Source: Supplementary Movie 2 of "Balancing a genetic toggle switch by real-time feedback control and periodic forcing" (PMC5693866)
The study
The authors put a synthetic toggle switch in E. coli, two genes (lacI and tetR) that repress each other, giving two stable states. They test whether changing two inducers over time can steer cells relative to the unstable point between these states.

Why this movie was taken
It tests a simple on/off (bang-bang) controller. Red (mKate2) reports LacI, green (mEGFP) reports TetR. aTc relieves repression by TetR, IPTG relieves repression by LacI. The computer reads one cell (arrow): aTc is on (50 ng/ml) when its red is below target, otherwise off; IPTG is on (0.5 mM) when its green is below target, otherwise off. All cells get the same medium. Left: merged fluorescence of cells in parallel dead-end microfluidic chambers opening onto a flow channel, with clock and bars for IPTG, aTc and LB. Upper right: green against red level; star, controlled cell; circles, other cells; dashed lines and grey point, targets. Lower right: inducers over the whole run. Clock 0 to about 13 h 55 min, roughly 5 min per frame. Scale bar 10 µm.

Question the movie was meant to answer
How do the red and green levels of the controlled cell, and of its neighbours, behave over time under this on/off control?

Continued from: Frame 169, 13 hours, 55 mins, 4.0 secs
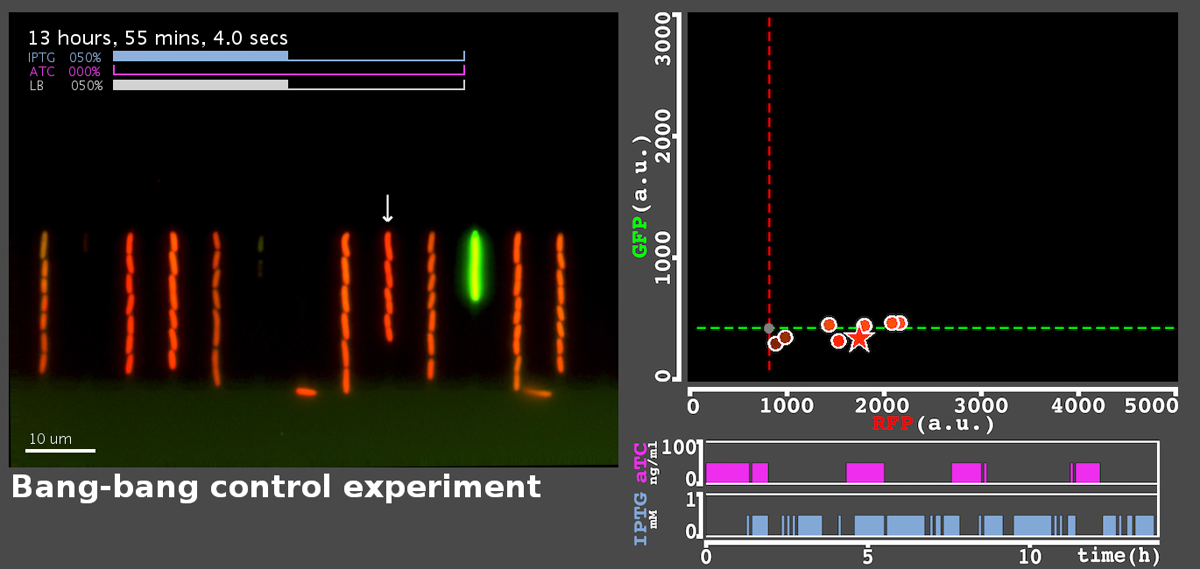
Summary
LacI and TetR repress each other, so either can dominate. aTc disarms TetR and favours LacI; IPTG does the opposite, while growth dilutes both proteins. The cells begin TetR-dominant, with mEGFP near 1,400 and mKate2 near 200 in the controlled cell. aTc releases lacI after about half an hour, and the cell becomes mKate2-rich by 2 h 10. It then swings repeatedly. mKate2 peaks near 2,750 (2 h 45), 1,830 (6 h 55), 3,050 (9 h 35) and 3,000 (13 h 15), with troughs near 400 (5 h), 550 (8 h 15) and 550 (11 h 45). Peaks are 2 h 40 to about 4 h apart. Normal columns grow by about 9% every 5 min throughout, doubling in about 38 min, and most of each fall in mKate2 matches that dilution. Rises continue for about 1 to 1.5 h after the later aTc pulses end, probably through residual aTc, continuing LacI synthesis and reporter maturation. After the first switch, mEGFP stays between about 290 and 510, so tetR probably remains partly active.

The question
The movie answers this clearly for the controlled cell and partly for its neighbours. The controlled cell leaves its initial state (0 to 2 h 10), then oscillates across the mKate2 target, mostly above it (3 h 30, 7 h 15, 10 h 30, 13 h 55), while mEGFP stays near target. It neither settles at the balance point nor returns to its initial mEGFP-high state. Plotted neighbours turn nearly together, but with variable amplitude. In the companion movie with a graded (PI) controller, neighbours split by about 7 h into mEGFP-rich and mKate2-rich groups; here the plotted ones do not. The strongly mEGFP-rich cells visible at 7 h 15 and 13 h 55 have no matching high-mEGFP points, so the plot overstates uniformity. The controlled cell's dip at 1 h 15 to 1 h 50 is a readout error, since its cells stay slightly brighter in mKate2 than most neighbours. Some inducer switches mismatch displayed values, and no uncontrolled run is shown here.

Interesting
The delayed on/off rule turns itself into strong, nearly periodic pulses given to every cell. That may be why neighbours stay together without being measured: each pulse could pull cells back before they commit. I am moderately confident of the pattern, less of the cause. Neighbour spread still depends on the cycle, roughly fourfold in mKate2 at 7 h 15 but 1.5-fold at 10 h 30. Replaying this pulse train without feedback, with lineage tracking, would test it.

Some cells that barely elongate stay mEGFP-rich, and the pair beside one closed end then loses mEGFP abruptly (near 10 h and 12 h 45). Growth arrest followed by leakage and death is likely but unproven. A membrane-integrity dye and a pH-insensitive reporter would separate leakage from quenching.

One closed-end cell lengthens only from about 4 to 11 µm between 7 h 40 and 13 h 55 without dividing. It is rich in both reporters at 10 h 30 and strongly mEGFP-dominant by 13 h 55, while plotted cells remain mKate2-rich. Slow growth may bias the toggle toward TetR, or the circuit may be damaged. The arrested pair's upper cell also lost about two thirds of its mKate2 from 7 h 35 to 11 h 15 while keeping most of its mEGFP, so bleaching or breakdown of mKate2 may contribute. Unscaled intensities, experimentally slowed growth and sequencing of recovered cells would help.

